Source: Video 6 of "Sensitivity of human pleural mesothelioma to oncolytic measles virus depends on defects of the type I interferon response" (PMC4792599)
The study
The authors expose human malignant pleural mesothelioma cell lines, established from patients' pleural effusions, and some healthy primary human cells to the attenuated Schwarz vaccine strain of measles virus, and compare viral replication, cell viability and antiviral responses.

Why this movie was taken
It is one of a set of time-lapse films of individual cultures exposed to virus, made alongside plate assays of fluorescence and viability. The file has no caption; from file order the cells are probably the mesothelioma line Meso152, but another line in the set is possible. Cells were seeded in 24-well plates a day before exposure to measles virus encoding eGFP at a multiplicity of infection of 1. Grey is transmitted light; green is eGFP encoded by the virus, reporting viral gene expression in cells. Single panel, 10x objective, no scale bar. Images are about 30 min apart; the printed clock runs from 00:00 to 004:16:30 (read as days:hours:minutes, about 112.5 h).

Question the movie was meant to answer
After exposure to the virus, does green signal appear, when and in which cells, and does the appearance of green and non-green cells change over time?

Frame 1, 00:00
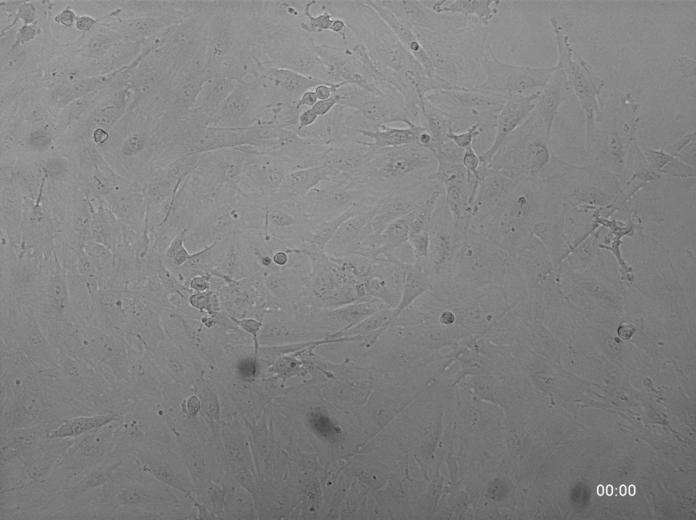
These adherent human cells, probably the mesothelioma line Meso152, have just met a measles virus carrying an extra gene for eGFP. From other work, the attenuated Schwarz strain enters non-lymphoid cells mainly through CD46, which most nucleated human cells carry. The viral H protein binds the receptor and F fuses the envelope with the plasma membrane, releasing a negative-strand RNA genome that the viral polymerase copies in the cytoplasm. eGFP therefore reports viral gene expression, not mere binding. Newly made H and F reach the cell surface and can fuse a cell with its neighbours into a syncytium. Against this, a cell can sense viral RNA and induce type I interferon, a response often defective in tumour cells. The film tests whether these cells let the virus express its genes, and what becomes of them.

At time zero no cell shows eGFP, as expected before transcription and translation. Most cells are thin, well spread and elongated, touching in a nearly continuous layer that would favour cell-to-cell fusion. A minority are rounded, clustered or shrunken with branched processes; they may be dividing, loosely attached or dying, but this early their shape is unlikely to reflect infection.

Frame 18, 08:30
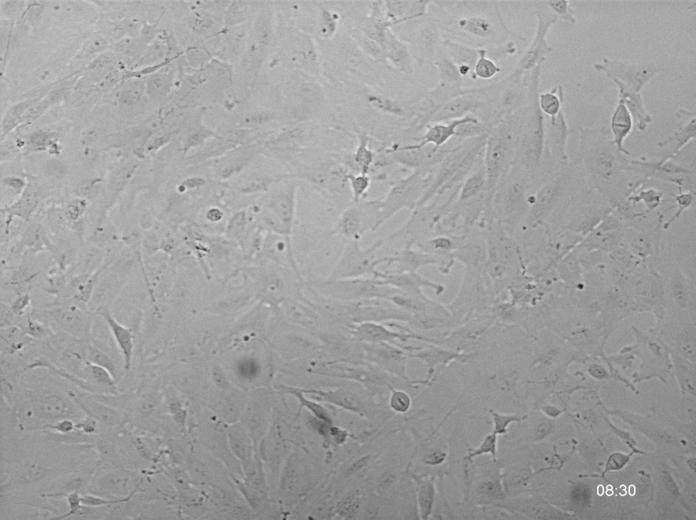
The cells keep cycling through the first 8.5 h with virus, and none yet shows eGFP. Several have rounded up with their chromosomes lined up as a dark bar across the middle, the metaphase plate; two stand near the upper right edge of the layer and others lie lower down. Similar plates and paired, daughter-like cells appear repeatedly over the interval, each only briefly. This supports division as the explanation for many of the rounded cells left open at the start, although small, dark, shrunken bodies are more likely dead cells or fragments.

The missing eGFP does not mean the virus failed to enter. Incoming genomes must first be transcribed, and eGFP must be translated, fold and accumulate to a detectable level; in other cell lines measles reporters often need about 12 to 24 h. The layer remains nearly continuous and spread, with no obvious syncytium, so viral H and F have probably not yet accumulated enough to drive fusion.

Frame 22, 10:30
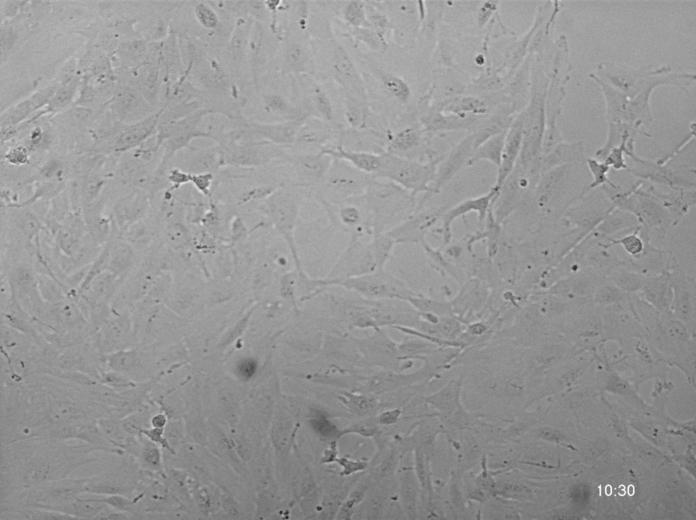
The cells complete division and return to the layer quickly. The two metaphase cells near the upper right have each become a pair within about 30 min. This fits anaphase, when separase cuts the cohesin joining sister chromatids, followed by an actomyosin ring pinching the cell in two. The daughters then flatten over roughly the next hour, probably rebuilding focal adhesions along processes left attached during mitosis.

The branched cell in the upper centre pinches into knobbly lobes, then respreads; just below it, a spread cell contracts into two bodies that flatten by 10:30. Much of the compact, branched shape that I left open as possible dying is therefore better read as cells in or just after division, some never rounding fully. The small dark bodies persist and remain probable debris.

At 10.5 h no cell shows eGFP and no syncytium is evident. Any virus inside has not visibly stopped division, though these cells' infection status is unknown.

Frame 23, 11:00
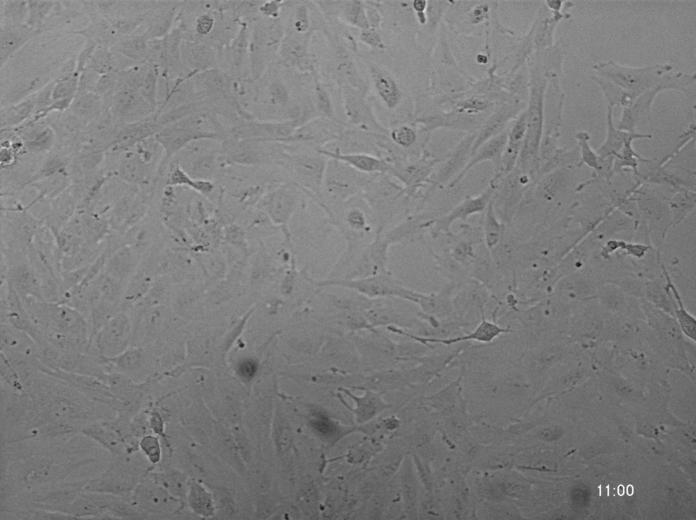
The cells are still dividing at 11 h, with successive stages visible in neighbours. Near the right edge, the rounded cell with a fine process at 10:30 is now a two-lobed pair, consistent with anaphase and cytokinesis within one 30 min interval. Just above it, the compact daughters have moved apart: one is a smooth spindle, the other still branched. This probably reflects Rac-driven actin protrusion and new integrin adhesions as mitotic contractility falls. The pair low in the layer has also flattened almost out of sight, again supporting post-mitotic respreading rather than death.

Right of centre, a cell has drawn into a compact body with a long, thin process, and another at the right edge has darkened and narrowed. Both may be retracting before mitosis or simply migrating; no metaphase plate is visible in either.

No cell shows eGFP and none has visibly fused, so viral gene expression remains undetected.

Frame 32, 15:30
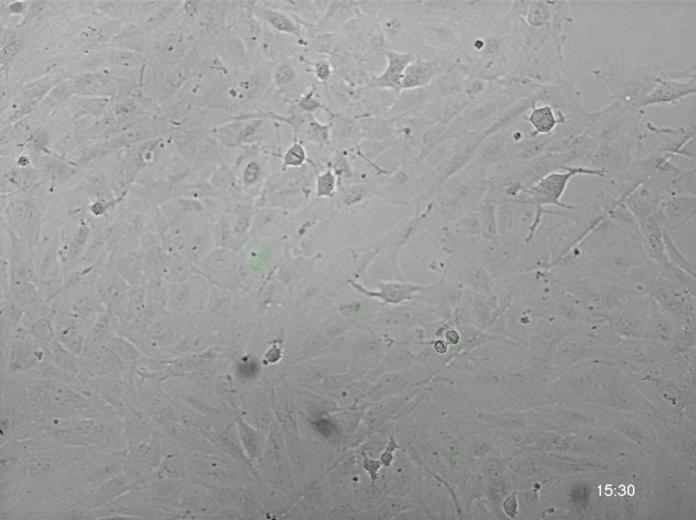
A few scattered cells have begun expressing viral genes. eGFP first becomes detectable at about 12:30 to 13:00 in a flat cell left of centre, with a weaker patch below the central elongated cell, and both persist to 15:30. The gradual brightening fits viral polymerase transcribing and copying genomes while eGFP accumulates. By 15:30, eGFP is also visible in an oval cell above the first, around a rounded pair right of centre and faintly lower in the layer. These separate sites suggest independent primary infections rather than spread, and none has visibly become a syncytium. Most cells remain negative, whether uninfected, restricting the virus or below detection.

Division continues alongside: one eGFP-negative cell shows a metaphase plate at 15:30, and the long-process cell I left open at 11:00 split by 12:00, so it was retracting before mitosis. The rounded pair may be daughters of an infected cell, though its parentage is uncertain, and rounding also makes weak eGFP easier to see.

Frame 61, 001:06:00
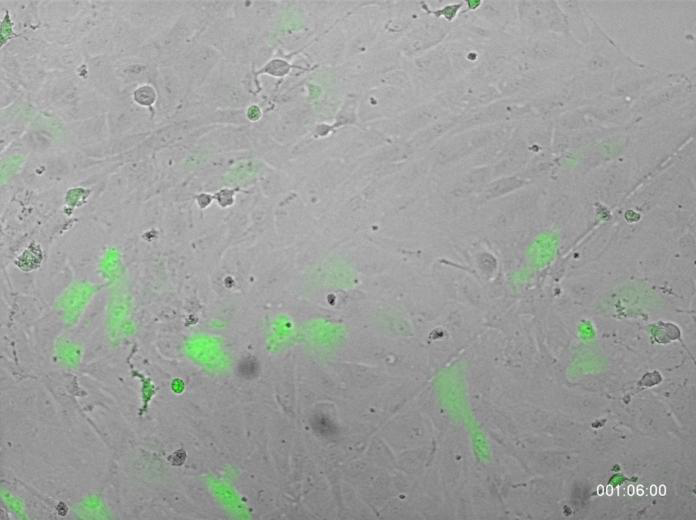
The infected cells now divide and die, stay spread and keep making viral proteins, or probably fuse. The oval cell from 15:30 rounds up with aligned or separating chromosomes at 16:00 and is two cells by 16:30, so viral gene expression does not prevent mitosis. Its daughters never respread: they bleb, shrink and have lost their eGFP by 22:30. The first flat eGFP-positive cell narrows by 20:30, contracts into a bright, knobbly body by 23:00, rounds up, and by 30:00 is a dim, dark body. Both sequences fit apoptosis with later membrane leakage, though caspases are not measured; a related vaccine strain induces apoptosis in other mesothelioma lines (PMC5609906).

In the lower layer, a bright spindle loses about half its peak brightness between 28:00 and 28:30 while a broad area beside it lights up, with little change in their summed eGFP. Such sudden sharing fits H and F opening a pore into an eGFP-negative neighbour; very rapid spreading of one cell is less likely.

Meanwhile a flat cell near the left brightens for almost 10 h, fitting continued viral transcription, and patches of positive neighbours develop around it, through late primary infections or local spread. Many cells remain negative, especially in the upper layer, and some still divide.

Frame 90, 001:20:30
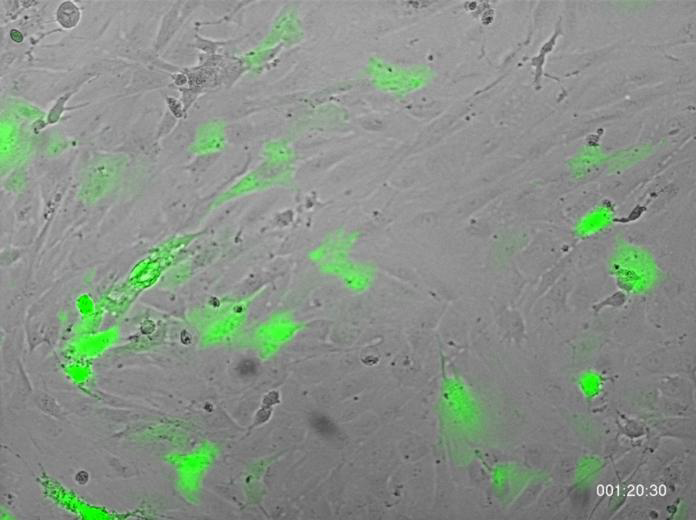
The infected cells now make far more viral protein, and some share it by probable fusion. The clearest case is in the lower layer. The spindle that shared its eGFP at 28:30 is drawn into the broad area by about 32:00 to 33:00, and a separate, newly positive spindle brightens below it. Between 35:30 and 36:00 the merged cell's positive area grows by almost half and its peak brightness falls by about 40 per cent, yet its total eGFP hardly changes. Cytoplasm has probably flowed into another eGFP-negative neighbour through an H/F fusion pore.

On the left, three positive cells of similar brightness join outlines by 34:30; by 35:30 a fainter part has separated while the other two stay merged. A vacuolated area appears beside them at 37:30, next to a bright neighbour that had contracted by 37:00. By 44:30 it is a long, lumpy strand against intensely bright knots. A retracting syncytium would look like this, but crowding hides which cells contribute.

Fusion is not general: two positive neighbours just right of this group touch yet stay distinct. Several upper-layer cells that were faint at 30:00 are bright by 44:30, so much of the rise is viral expression building up in cells already infected, with possible local spread added. Many cells remain negative, and rounded negative pairs suggest some still divide.

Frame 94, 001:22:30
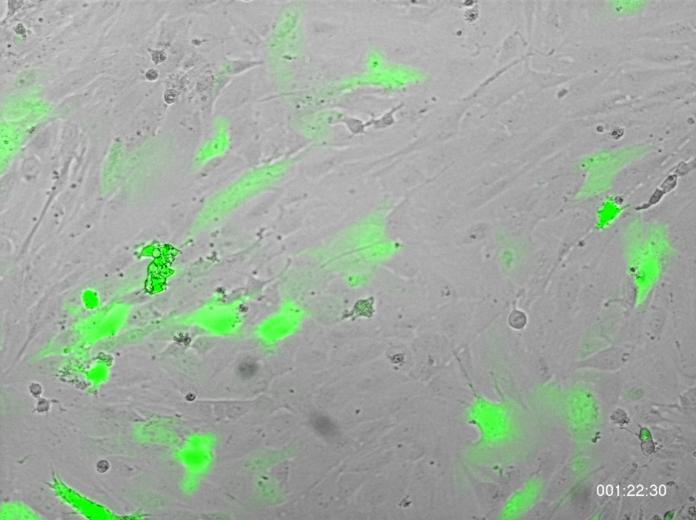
The infected cells are changing shape in two directions, and one mass dies. On the left, the vacuole-like strand shortens by 45:00, then within about 30 min collapses into a dense, knobbly body that does not respread, probably apoptosis or secondary necrosis. The bright cell at its lower end stays spread, so the two probably did not share open cytoplasm, and any fusion within the strand was local.

Contraction is not always fatal. Near the lower right, a compact, intensely bright cell elongates by 45:00 and flattens by 45:30. It dims as it thins, so the dimming need not mean lost viral expression. Nearby, a broad positive cell pulls in by 46:30, leaving thin retraction fibres and concentrating its eGFP.

In the upper centre, an eGFP-negative cell draws in and becomes a linked pair by 46:30, probably a division. Another negative cell, right of centre, narrows and rounds up, perhaps entering mitosis, though no metaphase plate is visible.

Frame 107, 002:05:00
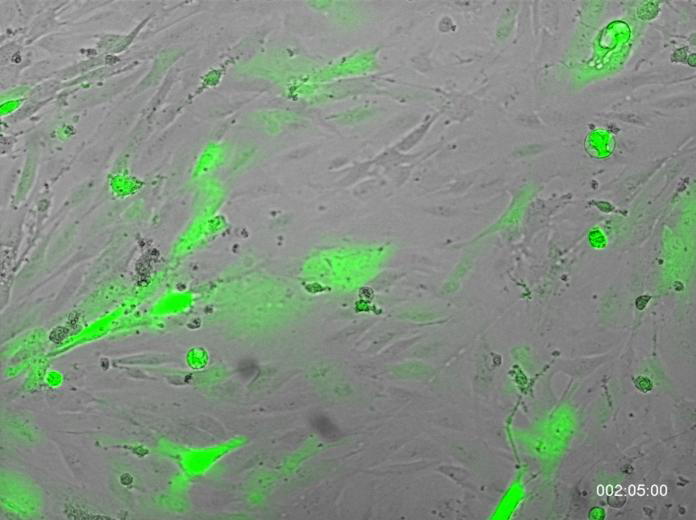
The infected layer is losing more cells, and one death now reaches membrane rupture. The collapsed knobbly body on the left keeps its eGFP until 49:00, but by 50:00 only a dark, granular remnant is left. Such abrupt loss fits soluble eGFP escaping through a failed plasma membrane, so apoptosis followed by secondary necrosis is likely, though no death marker is measured. Above it, a faint, flat cell contracts into a bright, spiky body by 48:00 and does not respread, probably the next to die.

Other infected cells swell. At the upper right, a broad cell draws in and by 53:00 is a vacuolated sphere, while one near the top edge first rounds into a vacuolated ball, then respreads with a large vacuole, perhaps through disturbed ion control or membrane trafficking.

Infection does not stop motility: the lower-right cell with retraction fibres moves away, trailing a long tail. Left of centre, a bright, sharply bounded cell gains a dimmer extension at 48:30 and by 52:00 is a broad, faint sheet. Its eGFP has spread over a much larger area, through flattening or fusion with a thin neighbour. A rounded, mostly negative pair at 50:00 is probably a division, and many cells remain negative.

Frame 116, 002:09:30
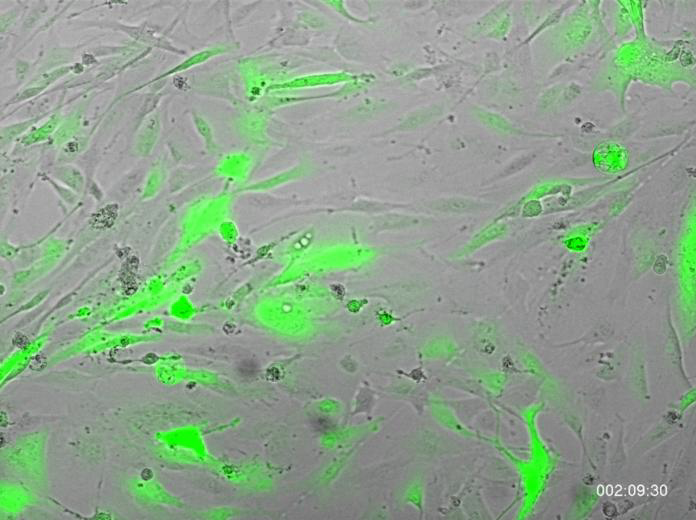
The infected layer is still losing cells, yet one cell attempts an abnormal division. Right of centre, a rounded, weakly positive or overlapped cell shows a three-armed chromosome plate at 55:00 to 55:30 and by 56:00 is a cluster of three bodies. This is probably a tripolar mitosis, as extra centrosomes or a polyploid nucleus can cause. In other cancer cells, fusion is one route to such divisions (PMC6721694), but no fusion of this cell was seen.

Elsewhere membranes fail. The spiky body at the upper left keeps its eGFP until 56:30 and is a dark, granular remnant by 57:00; a rounded cell at the lower left goes from intensely bright to a dark fragment between 57:00 and 57:30. Both fit soluble eGFP escaping.

Vacuoles are not a death sentence: the cell near the upper right edge carries its vacuole as a pale sac to 56:30, then has lost it by 57:00 and spreads into a many-armed shape, so any ion failure was reversible. The vacuolated sphere below it stays bright, so it probably still holds its membrane.

Left of centre, a broad, faint cell draws in and brightens by 54:30, concentrating eGFP. More thin upper-layer cells now show weak eGFP, probably later expression, though sharper focus may help.

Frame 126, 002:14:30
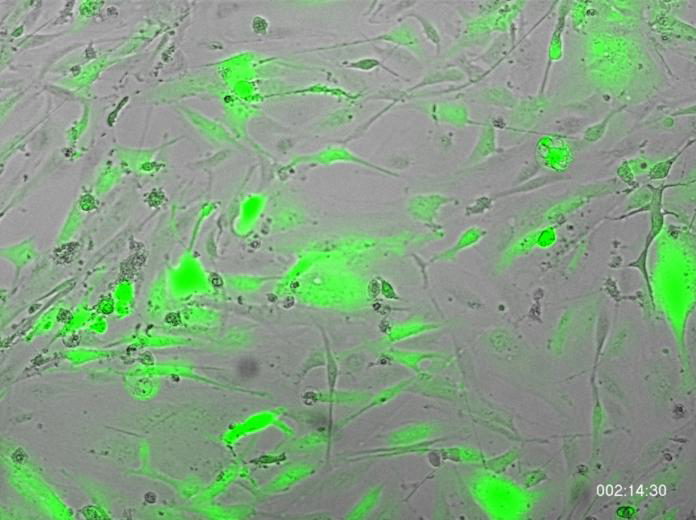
The infected cells continue to rupture, yet survivors remain highly contractile and motile. On the left, a compact positive cell rounds into a bright sphere by 58:30 and is a dark, granular remnant by 59:00, again fitting apoptosis followed by membrane failure. A positive body beside the broad cell above it loses its eGFP similarly by 58:30. Nearby positive strands break into knobbly clumps that still hold eGFP, probably dying cells.

Apparent fusion can mislead: that broad cell and its upper neighbour look continuous at 58:30 to 59:00 but are separate by 60:00, so they had only touched or overlapped. The central pair has also merged in outline by 62:30; fusion remains possible.

In the upper layer, the rod-like cell pulls into a bright body, leaving a beaded process. The lower positive cell migrates rightward. At the upper right, the many-armed cell spreads into a foamy, then flatter, dimmer sheet, suggesting vacuolation without immediate rupture. Many thin cells remain weak or negative.

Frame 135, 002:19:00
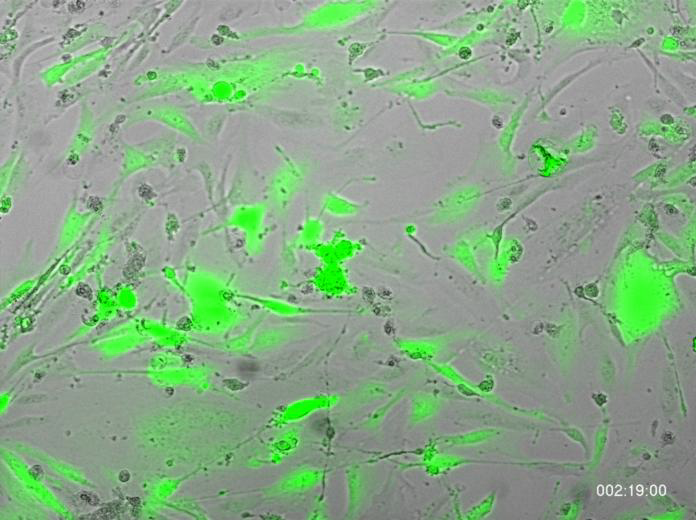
The infected cells keep pulling in and rupturing, and the central merged pair now collapses in two steps. Its upper part is a knobbly, bright mass by 63:00 while the lower part is still flat and dimmer across a sharp boundary; the lower part contracts by 63:30. Different timing and different eGFP levels across the boundary favour two adhering cells over one shared cytoplasm. The resulting two-lobed body keeps its knobbly arms and eGFP through 67:00; the blebs and failure to respread suggest dying.

Right of centre, a cell whose eGFP had gathered into a bright sphere becomes a dark, granular body between 66:00 and 67:00, again fitting membrane rupture. The vacuolated sphere at the upper right shrinks by 66:00 to a bright, ragged clump inside a pale envelope, so its stability did not last; protein condensing or trapped there would explain the remaining signal.

Others remain dynamic: the bright cell left of the collapsed pair spreads, extends a lobe, then retracts. At the lower left, a very broad, thin cell gradually gains eGFP, probably late viral expression.

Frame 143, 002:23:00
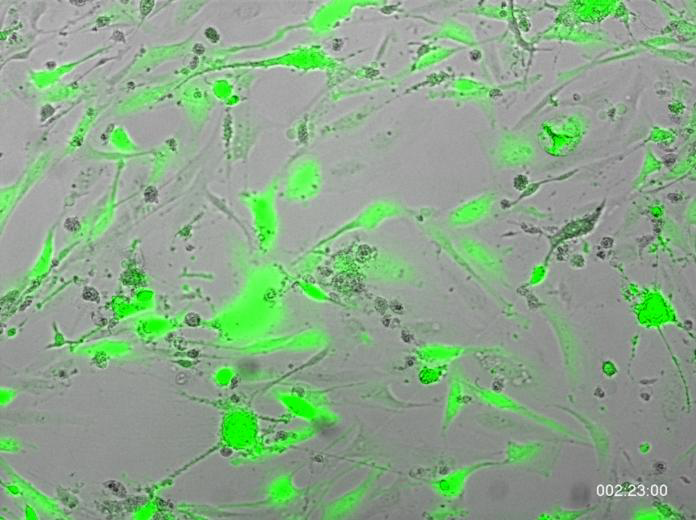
The infected cells now collapse from the widest, flattest shapes, often within 30 to 60 min. The very broad, thin cell at the lower left stays spread until 70:00, but by 70:30 is an intensely bright, knobbly body on long retraction fibres, leaving bare substrate. Its faint signal therefore hid much viral product spread thinly, and I understated its eGFP load. Such speed suggests actomyosin contraction as adhesions release, with blebbing probably marking apoptosis, though respreading remains possible. The large cell near the right edge contracts similarly from 67:30 and is compact by 68:00; the foamy sheet at the upper right follows by 69:30. The broad upper-left cell narrows to a bright spindle only at 71:00, so its fate is open.

The central collapsed pair shows how eGFP is finally lost. At 70:00 smooth, eGFP-filled balloons swell from it, and by 70:30 it is mostly dark granules. Cytoplasm probably flowed into blebs of detached membrane that swelled and leaked, which supports death but not fusion. Right of centre, a granular, barely positive cell also shrinks by 70:00. Contraction is therefore not confined to strongly positive cells; low viral expression or bystander stress could explain it.

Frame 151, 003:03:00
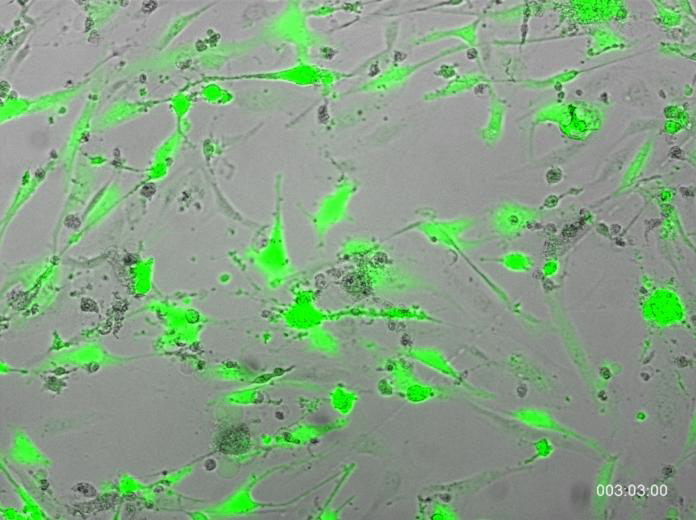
The infected cells show that collapse and membrane rupture are separate steps with a variable delay. The knobbly lower-left body, whose respreading I had left open, spreads only partly around 72:00; it holds its eGFP to 73:30, swells into eGFP-filled blebs at 74:00, then is largely a dark, granular sphere by 74:30, about 4 h after contracting. This fits apoptosis followed by secondary necrosis, with soluble eGFP escaping. The compact cell near the right edge, collapsed since about 68:00, still holds its eGFP at 75:00.

The large, bright central cell now takes the same first step. It draws in gradually from about 72:30, then between 74:00 and 74:30 shrinks to an intense, knobbly body with a long, beaded arm. A small positive neighbour had rounded above it and seems drawn into the mass, by fusion or tight adhesion. Its brightening partly reflects eGFP being concentrated.

Right of centre, the granular, barely positive cell fragments by 72:30, so it was dying; infection with little viral expression or bystander injury remains possible. Other positive cells stay spread and motile, while bare substrate persists between them.

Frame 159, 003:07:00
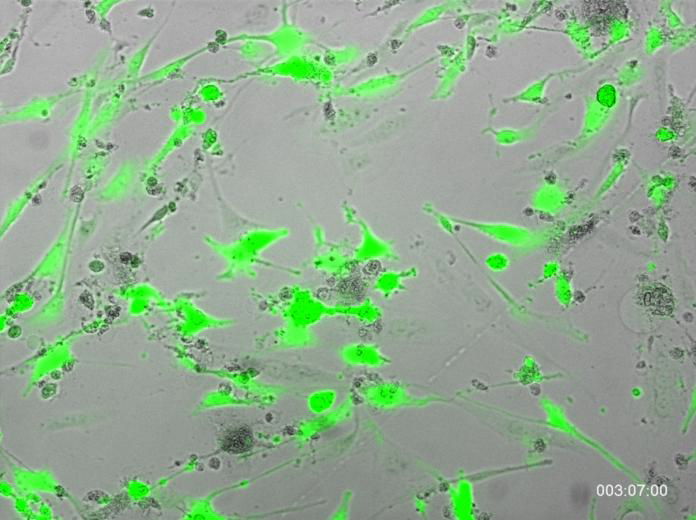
The infected cells again rupture by ballooning, here slowly enough to follow. The compact cell near the right edge, collapsed since about 68:00, swells at 77:30 as an eGFP-filled bleb grows from its side. At 78:00 the bleb holds most of the eGFP while the body beside it is already dark; by 78:30 the bleb has faded, and by 79:00 it is an empty, pale ghost. Cytoplasm probably flowed into membrane detached from its actin cortex, which swelled as ion control failed, then leaked. That is about 10 h after contraction, against about 4 h for the lower-left body, so the delay varies widely. The foamy cell at the top edge also loses most of its eGFP, by 77:00.

New collapses continue: right of centre, a thin, weakly positive cell shrinks into a knobbly body by 75:30, and a diffuse cell beside the central debris is compact by 76:30. The collapsed central mass keeps its eGFP but pulls in its beaded arm between 77:30 and 78:30, so some contractility probably remains.

Left of centre, a bright cell spreads into several arms, so high viral expression still permits motility.

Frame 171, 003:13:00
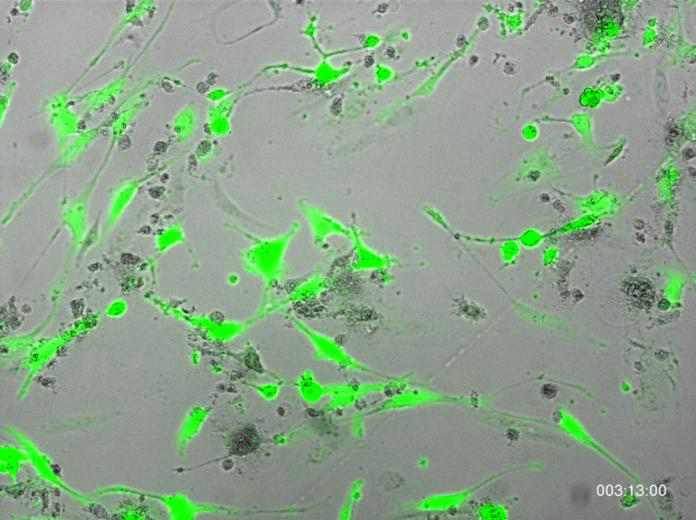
The infected cells now separate clearly into dying and still mechanically active ones, even where they touch. The central collapsed mass keeps its eGFP to 83:00, then is dark granules by 84:00, about 9 h after it contracted, again fitting late membrane rupture. An elongated positive cell emerges from beside or beneath it and holds its eGFP through 85:00. That cell therefore did not share the ruptured cytoplasm, so at least part of the apparent merging there was adhesion or overlap, not fusion.

At the upper centre, one bright cell dims and becomes granular around 82:00, leaving a dark strand beside a bright, branched neighbour. The compact, beaded cell at the lower right loses its eGFP by about 80:00 to 81:00.

Below the central mass, a compact oval cell stretches into a spindle by 82:00, and the many-armed cell left of centre pulls in some arms while extending a new lobe. High viral expression still permits actin-driven spreading, so compactness alone does not predict death.

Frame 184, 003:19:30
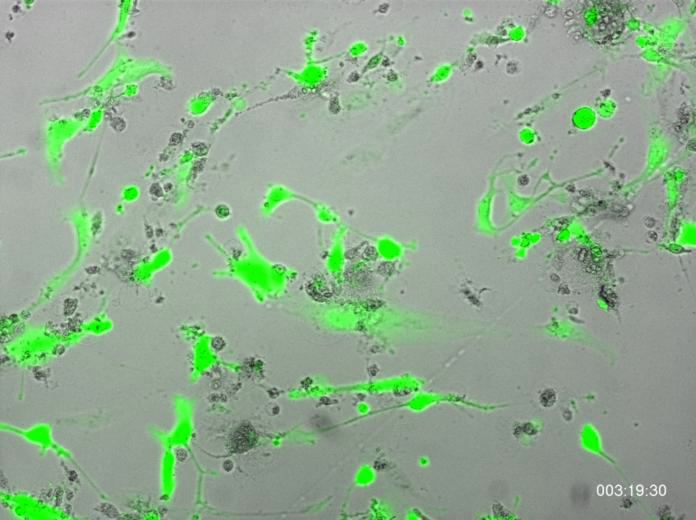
The infected cells both touch and, in one case, probably share cytoplasm. The spindle below the central debris and the many-armed cell look joined end to end from about 87:00, stay linked by a beaded strand to about 90:30, then part, so that link was contact. Between 89:00 and 89:30 the spindle dims while a thin area on its far side lights up, with little change in their combined eGFP; by 91:30 it is a broad, dim sheet. Fusion with a thin, faint neighbour explains the sudden transfer best, but rapid spreading is possible. Either way the dimming need not mean lost viral expression.

Just below, a small positive cell rounds up by 88:00 and is a pale ghost by 89:30, its membrane probably ruptured. The larger sphere at the end of the neighbouring strand disappears between 91:00 and 91:30, yet the strand keeps its eGFP, so the two probably did not share open cytoplasm.

At the upper right, a ragged positive clump becomes a smooth, enlarging sphere. It still holds eGFP; probably water enters as ion control fails, and it may rupture next. At the lower left, two positive cells share one outline from about 88:00; fusion is possible but unproven.

